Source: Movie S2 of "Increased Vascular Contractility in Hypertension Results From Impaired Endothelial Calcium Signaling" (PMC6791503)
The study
The authors compare small mesenteric arteries from normotensive Wistar Kyoto rats and spontaneously hypertensive rats, measuring artery contraction and calcium in the endothelial cells lining the vessel.

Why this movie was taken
It records basal calcium in the endothelium of an artery cut open and pinned flat, with no mechanical or pharmacological stimulation. Movie S2 is the normotensive rat and Movie S3 the hypertensive rat; which strain is shown here is not certain. Cells are loaded with the calcium dye Cal-520 (brighter when calcium rises). Top left: raw fluorescence. Top middle: the same data as pseudocoloured fractional change in calcium fluorescence. Top right: automatically detected calcium events (white), with coloured circles at their initiation sites. Bottom: calcium traces from the circles, in matching colours. Wide-field imaging, ×100 objective, 20 Hz; printed clock 0.00 to 59.95 s; field about 133 µm across, scale bar 20 µm.

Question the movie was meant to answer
What calcium activity, if any, occurs in unstimulated endothelial cells, and where, when and how far does it extend?

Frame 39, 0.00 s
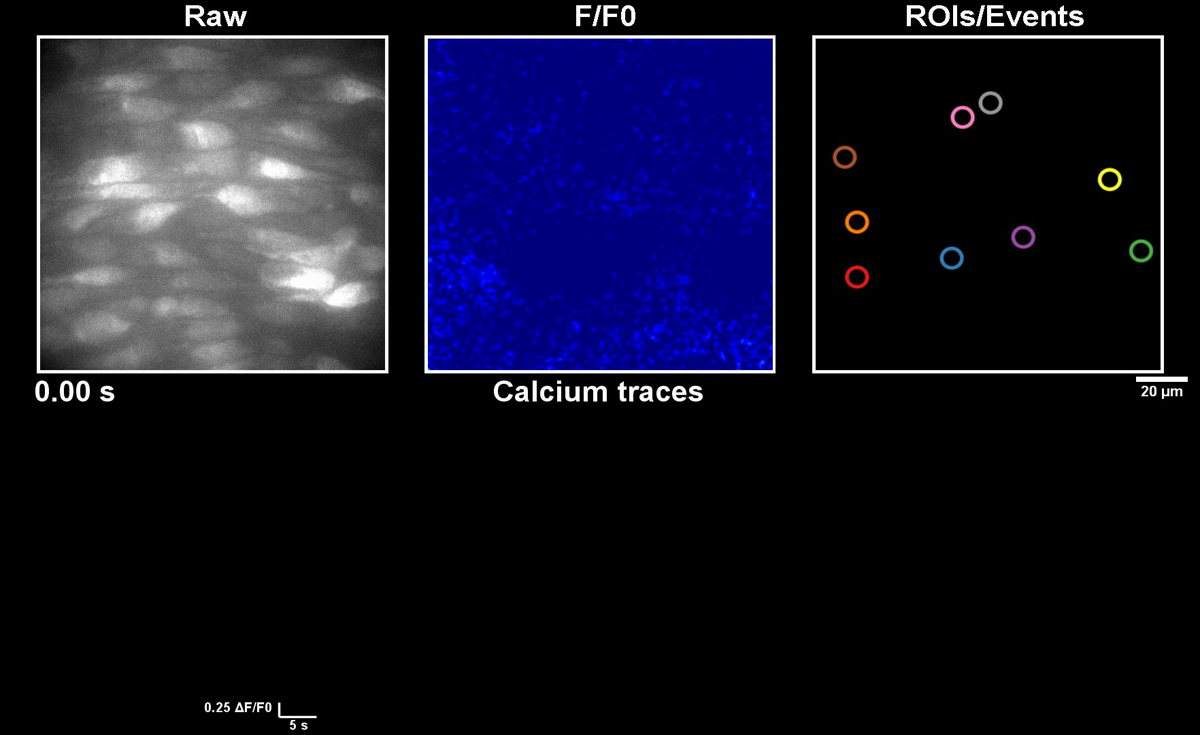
The endothelium is the one-cell-thick lining of a small mesenteric artery, here from a normotensive rat and opened flat so its cells can be watched directly. Its elongated cells lie side by side along a shared axis, probably that of blood flow. From other work, such cells can raise calcium by releasing it from the endoplasmic reticulum through IP3 receptors or by letting it in through channels such as TRPV4. In this kind of preparation, basal events stopped when the ER was emptied or IP3 receptors were blocked, but survived removal of external calcium and a TRPV blocker (PMC6341391), so store release is the leading explanation here. Calcium drives nitric oxide production and opens potassium channels, and both relax the underlying smooth muscle. Gap junctions can pass the signal between neighbours. The experiment asks whether cells signal without any stimulus, and whether a rise stays local, fills a cell or crosses into others.

At this moment the sheet is near rest: fractional calcium is low almost everywhere, and no event has been detected. Cal-520 is brighter in some cells and over their thick, probably nuclear, centres, but raw brightness also reflects dye loading and cell thickness, so it does not rank resting calcium. One faintly raised, grainy patch overlaps a marked site near the edge of the field; it could be an event starting or ending, or merely noise. The nine circles mark chosen initiation sites from the whole recording, so they point to activity at other times rather than show it now.

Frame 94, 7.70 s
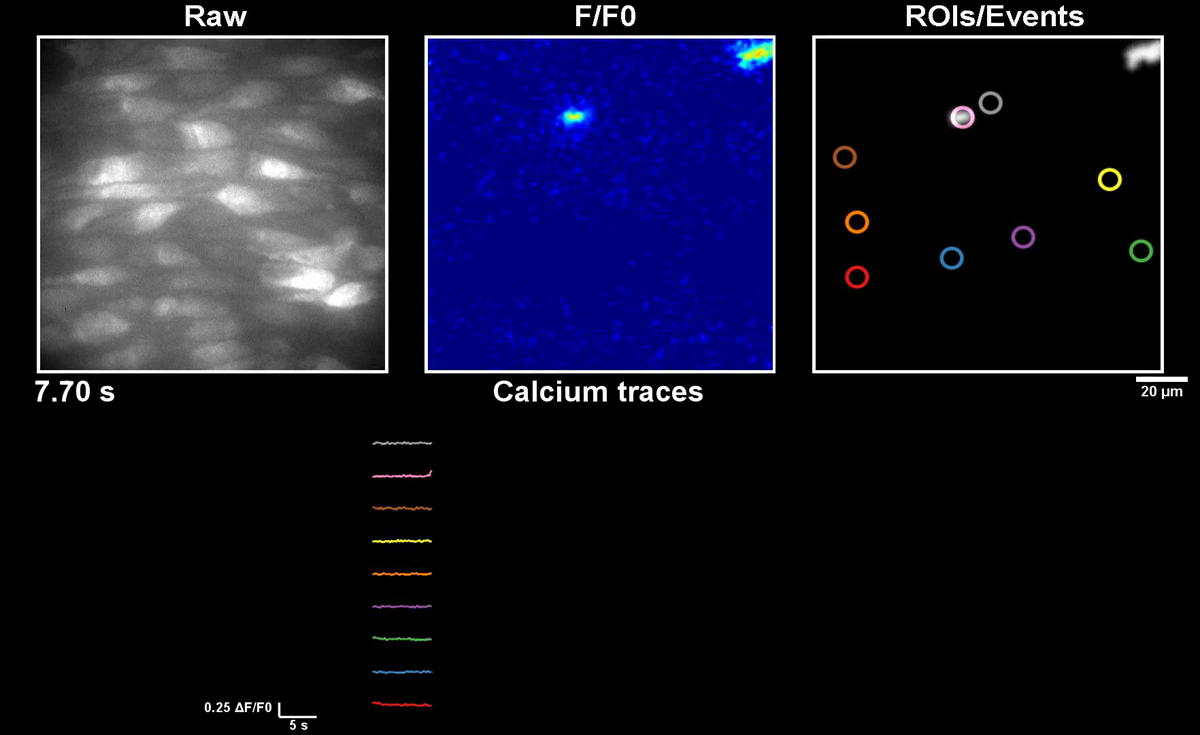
Two endothelial cells are now releasing calcium with no stimulus, so the resting sheet is spontaneously active. The first clear release was tiny: an uncircled focus about 10 µm wide near the centre of the sheet rose from 3.3 s, peaked near 3.7 s and had dispersed by about 5 s. A cell at the corner of the field then fired far more strongly, rising from about 5.8 s to a peak near 6.85 s. By 7.70 s its Cal-520 signal is weaker and patchier, as expected if pumps are returning calcium to the ER and out of the cell. The field edge cuts this event off, so its origin and full extent are unknown.

The second cell is just starting: the trace at its site turns up only at the end, and the rise covers roughly 10 µm, less than a cell length. Such a focal onset suggests a cluster of IP3 receptors opening, though channel entry could look similar. A marked site about 12 µm away stays flat, so the rise has not reached it. The two cells lie about 70 µm apart with quiet tissue between, so they are probably independent.

The grainy patch at the start faded within 1.3 s, and the trace of its marked site fell with it from about 0.03 ΔF/F0. It may therefore be the tail of a release that began before the recording, although the whole sheet also dimmed slightly at first.

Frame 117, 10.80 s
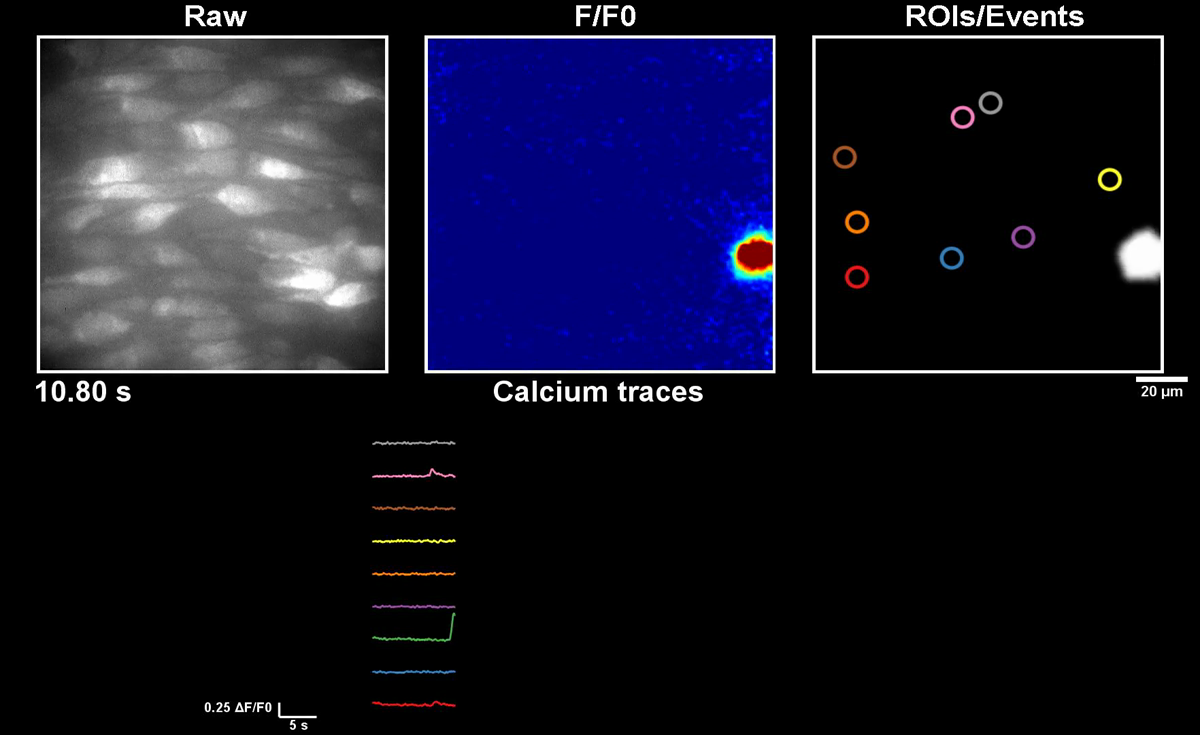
A third endothelial cell, at the edge of the field, now shows the strongest marked-site response so far. It was quiet at 9.80 s. Calcium had risen at its initiation site by 10.40 s, and by 10.80 s the area had widened from roughly 10 to 20 µm, with the trace up about 0.5 ΔF/F0. This fast growth in size and strength probably reflects calcium released through IP3 receptors recruiting nearby receptors. The area looks wider than one cell, but out-of-focus light could explain that; marked sites 30 to 45 µm away stay flat, so spread to neighbours is not shown.

The second cell's event did the opposite: it dimmed and blurred outward by 8.75 s and was gone by about 9.80 s, as if too little release occurred to sustain a wave and the calcium diffused and was removed. A distant site gave an even smaller, brief blip near 8.4 s. Unstimulated cells thus produce both local and larger events.

The corner event did not simply decay. As its first focus faded, calcium rose again about 7 µm further into the field, peaking near 8.6 s, so a second release site there or a neighbour probably opened. Both had nearly recovered before the third cell fired, about 75 µm away, so a link between them is unlikely.

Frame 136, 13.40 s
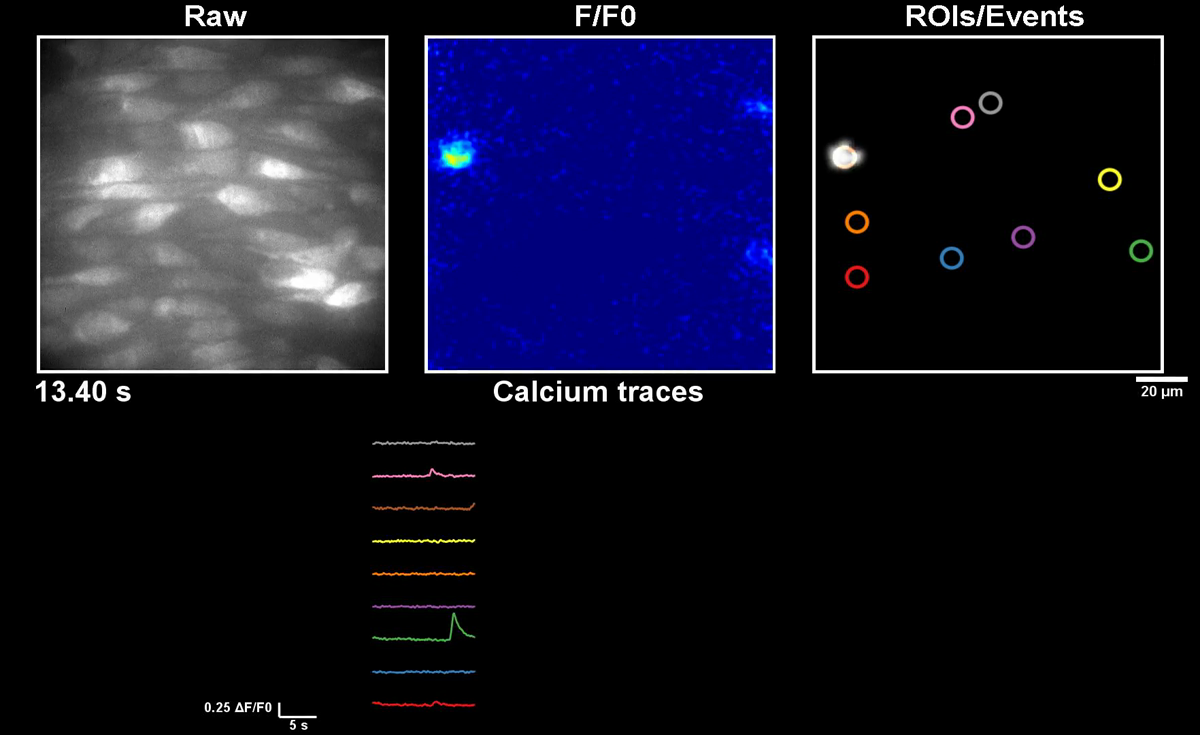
The third cell is clearing its calcium, and two more endothelial sites have fired on their own. Its rise took under a second, but the fall takes over two: the trace drops steeply, then tails to near baseline by 13.40 s. This probably reflects release shutting off while slower pumps refill the ER and export calcium. Calcium lingers on the field-edge side of its initiation site, so the rise probably travelled that way, perhaps out of view.

About 55 µm away, another cell at the same edge was raised by 11.80 s, strongest near 12.30 s and almost recovered by 13.40 s. The marked site between them stayed flat, so no wave crossed the visible sheet, though a route outside the field is possible.

Across the sheet, a focal rise appeared by 13.00 s and now covers about 10 µm, its trace just turning up. Its distance and the quiet cells between suggest independent release; whether it will spread is not yet clear.

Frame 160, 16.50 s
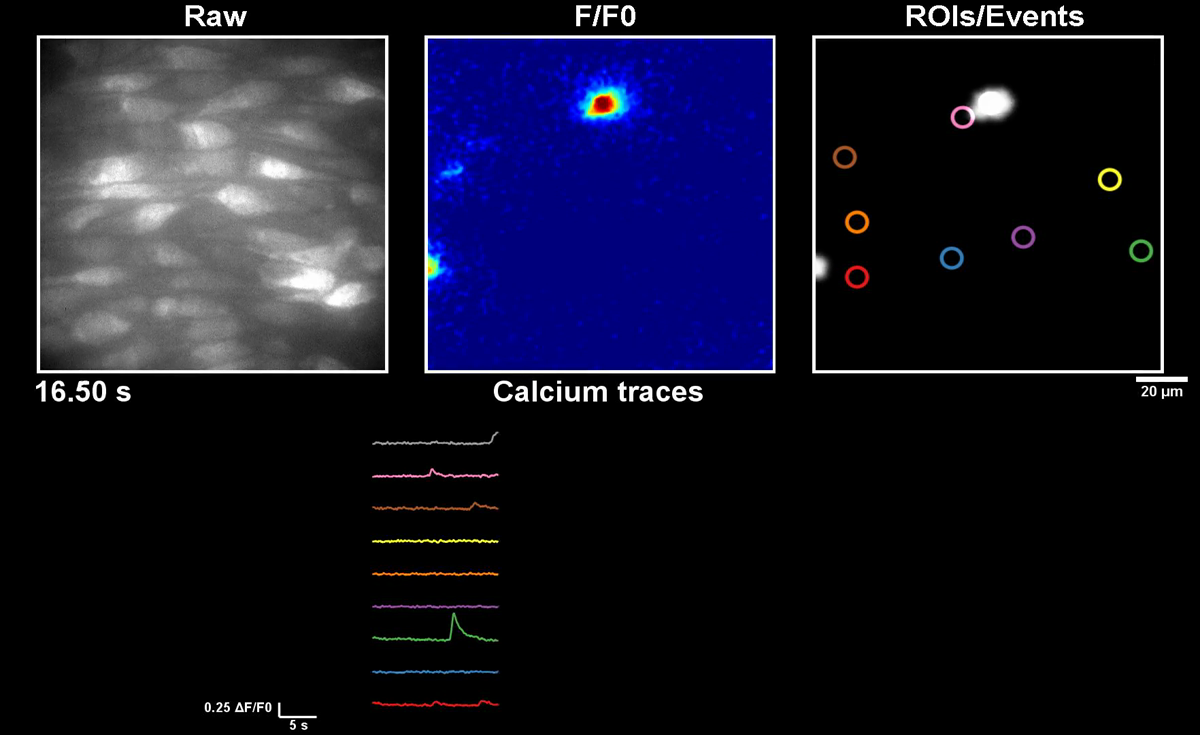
A new endothelial cell is now firing strongly, while the focal rise across the sheet has failed to grow. That earlier rise dimmed and smeared along the cell by 14.40 s. Its trace peaked near 0.1 ΔF/F0 and only faint calcium remains, so release probably stopped too soon to recruit more receptors.

Nearby, calcium rose at the field edge by 13.95 s, then at a marked site about 15 µm inward by 14.40 s. A faint band soon joined them, so calcium may have spread inward and triggered the second focus, or both released separately. The inner site, which also blipped near 8.4 s, is evidently a repeat release site; it faded by about 16 s. The edge focus has stayed raised for over two seconds, suggesting prolonged release or entry.

The new event, absent at 15.50 s, started by 16.00 s and is still growing at 16.50 s. It lies about 12 µm from the second cell's site, whose trace remains flat, so the two spots can fire separately.

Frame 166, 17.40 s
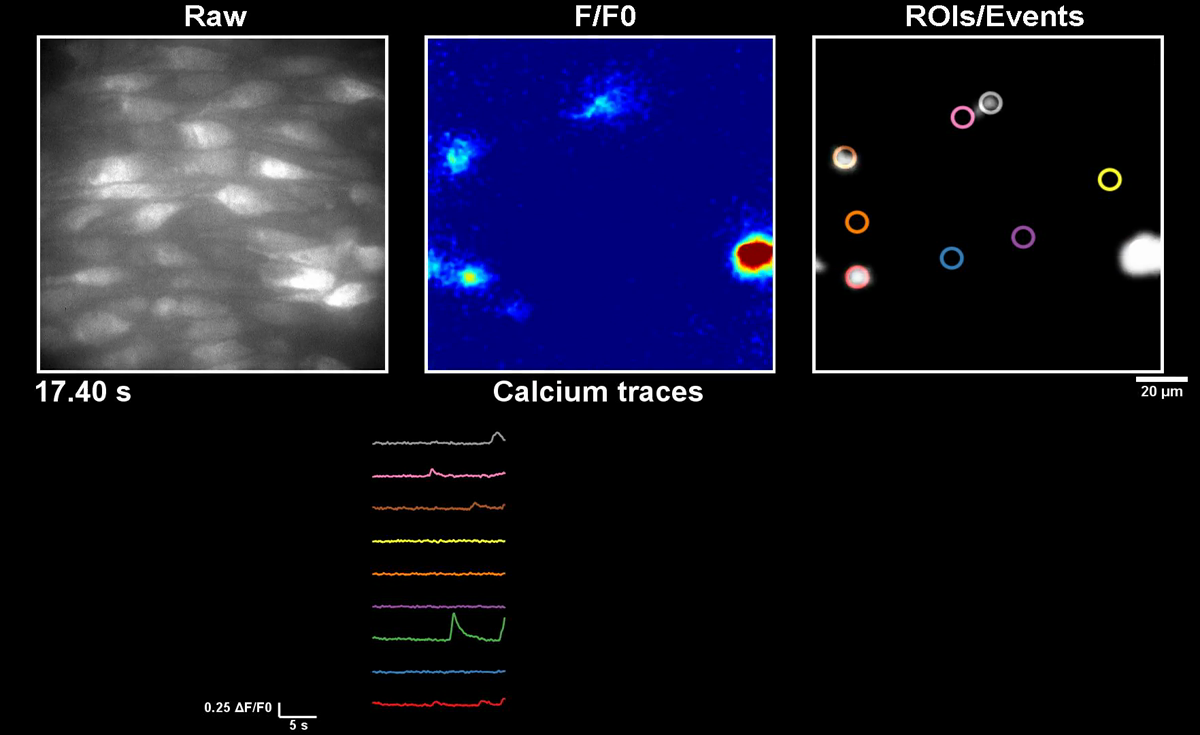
Three endothelial sites that had already fired are releasing calcium again, so unstimulated activity keeps returning to the same spots. The strongest is the third cell, whose trace was back at baseline: its initiation site lit up again by 16.95 s, about 6 s after its first event. By 17.40 s the rise had spread to at least 16 µm and reached about 0.4 ΔF/F0, still climbing. Such a gap would let the ER refill and IP3 receptors recover, though the movie cannot show either.

The site near the opposite edge began its third rise by 17.00 s, while the edge focus beside it was shrinking after more than three seconds. About 45 µm from it, the focal site from 13.00 s restarted by 17.20 s. A marked site between these two stays flat, so their near-coincidence is probably chance.

The cell that started near 16.00 s is already fading. Its calcium smeared toward the second cell's site, whose trace lifts only slightly, more like diffusion than new release.

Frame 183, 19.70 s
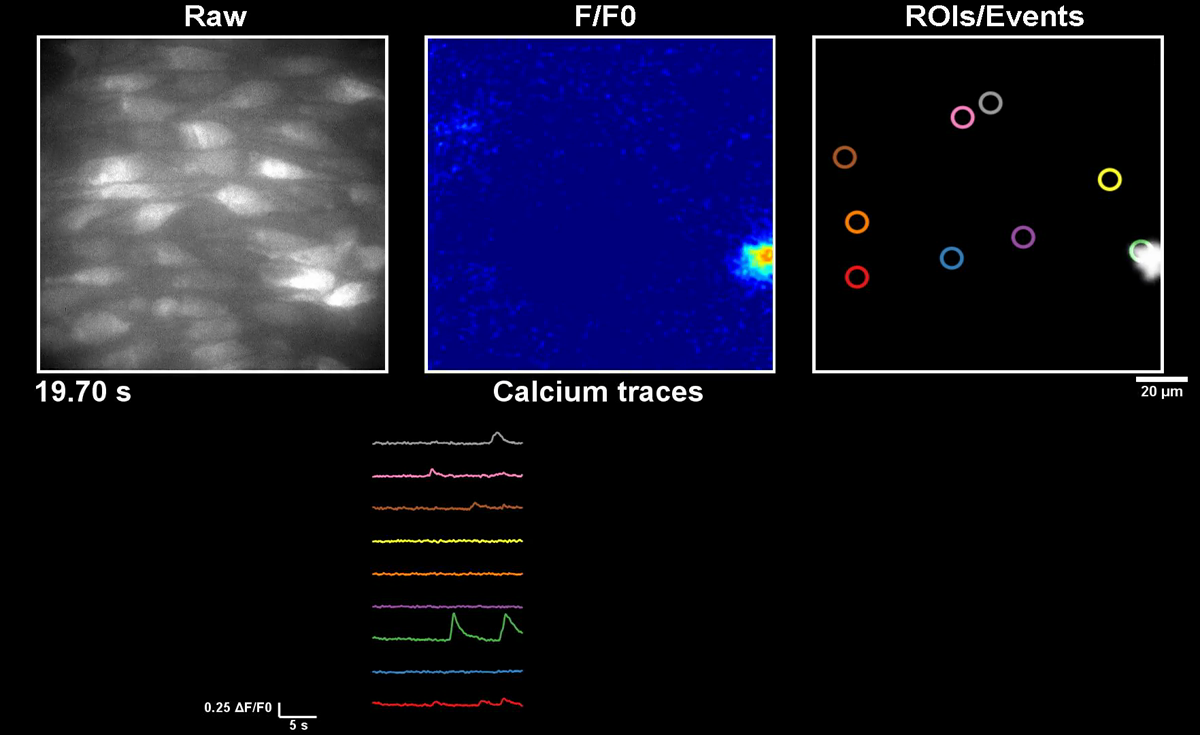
The third cell is repeating its first response almost exactly: its second peak again reaches nearly 0.5 ΔF/F0, so its store had evidently recovered enough in about 6 s. Calcium at the initiation site peaked by about 17.6 s, yet the raised area kept widening toward the field edge until about 18.3 s, as expected if release travels outward while the origin already recovers. It is now shrinking, with calcium lingering on the edge side as before, which suggests a preferred route within this cell.

The two weaker repeat sites stayed near 0.1 ΔF/F0 and faded without spreading, the pattern of releases too small to recruit a wave.

A new focus appeared by 18.90 s, about 11 µm from one of these fading sites, and was nearly gone by 19.70 s. Leftover calcium smeared there may have sensitised IP3 receptors, or a neighbouring cell fired independently. It was detected but carries no circle, so the marked traces alone understate how many places can release calcium.

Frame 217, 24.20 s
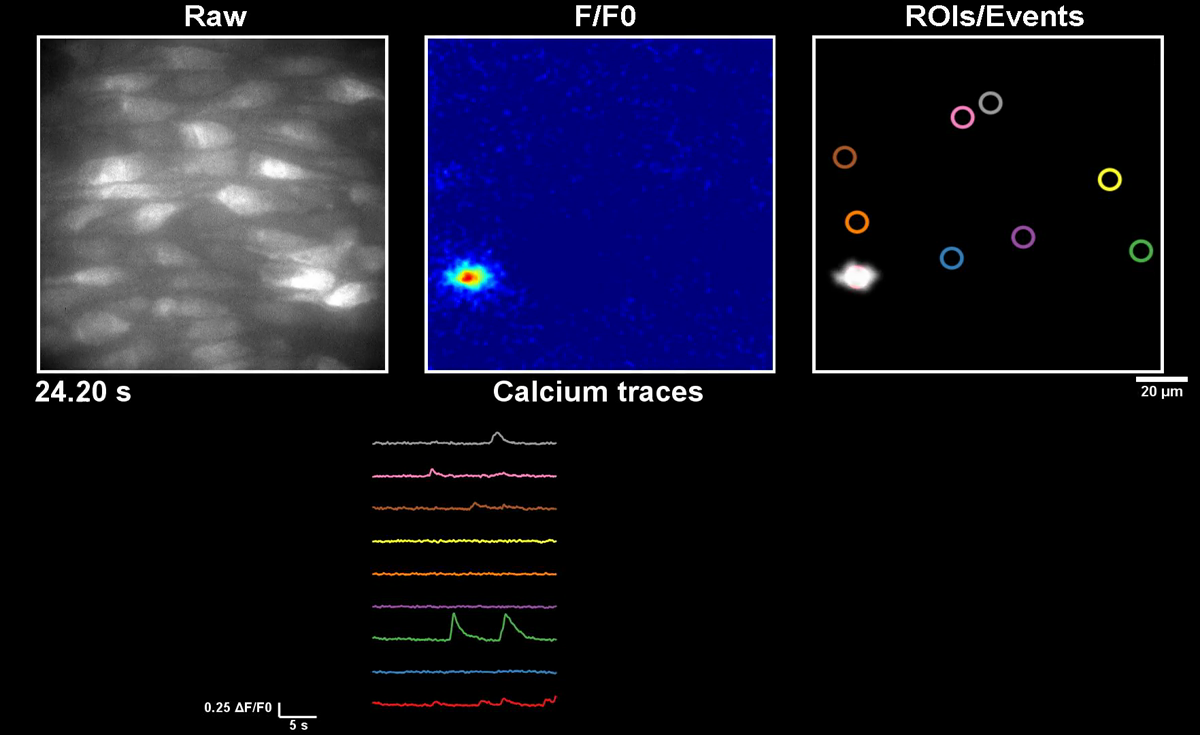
The repeat site near the edge opposite the third cell is now firing for the fourth time, and its release is building. After the sheet had been almost silent at 21.15–21.90 s, calcium rose there by 22.80 s, levelled off near 0.1 ΔF/F0, then climbed again to roughly 0.15, its highest yet. This two-step rise, slower than the third cell's, suggests a small release that later recruited more IP3 receptors, though prolonged entry could also contribute. The raised area is now about 17 µm long and stretched along the cell axis, and a marked site 21 µm away stays flat. This revises my view of the site as only weak: one spot can produce releases of different sizes.

The third cell was nearly clear by 20.50 s. Two small foci also came and went at uncircled spots: one about 14 µm from the active site, gone by 21.90 s, and another about 40 µm away, raised at 22.80–23.40 s and almost gone now. Both stayed local.

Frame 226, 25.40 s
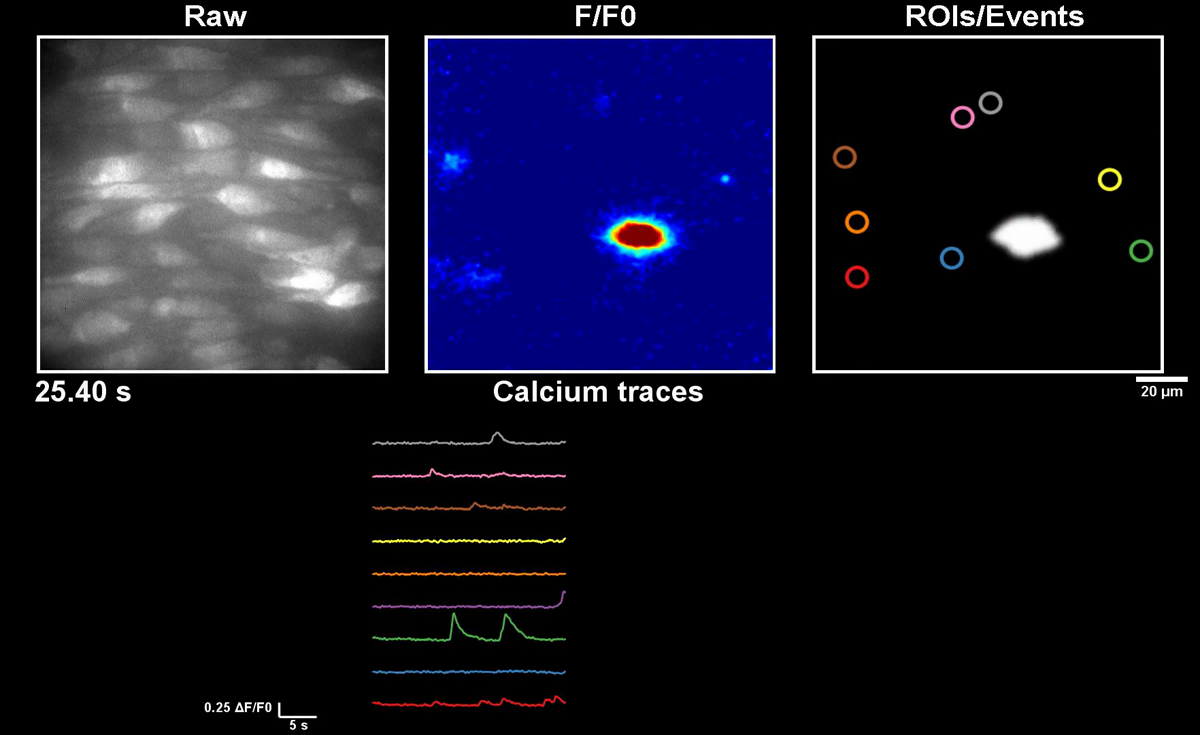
A previously silent endothelial cell near the middle of the field has gone from a point-like release to a large rise in about a second. Its site glowed faintly by 24.55 s and was about 5 µm wide at 24.80 s. By 25.40 s the raised area is roughly 26 µm long and stretched along the cell axis, with its trace near 0.25 ΔF/F0. A faint start followed by accelerating spread both ways suggests a few IP3 receptors recruiting others through much of one cell. The nearest marked site, 29 µm away, stays flat, so transfer to a neighbour is not shown.

The fourth event at the edge site is fading into a faint smear, its release evidently over.

By 25.40 s a first, tiny focus has appeared about 40 µm from the large event, and two earlier sites glow weakly, one of them the focal site from 13.00 s. Quiet tissue separates these spots, so their clustering in time is probably chance rather than a travelling wave.

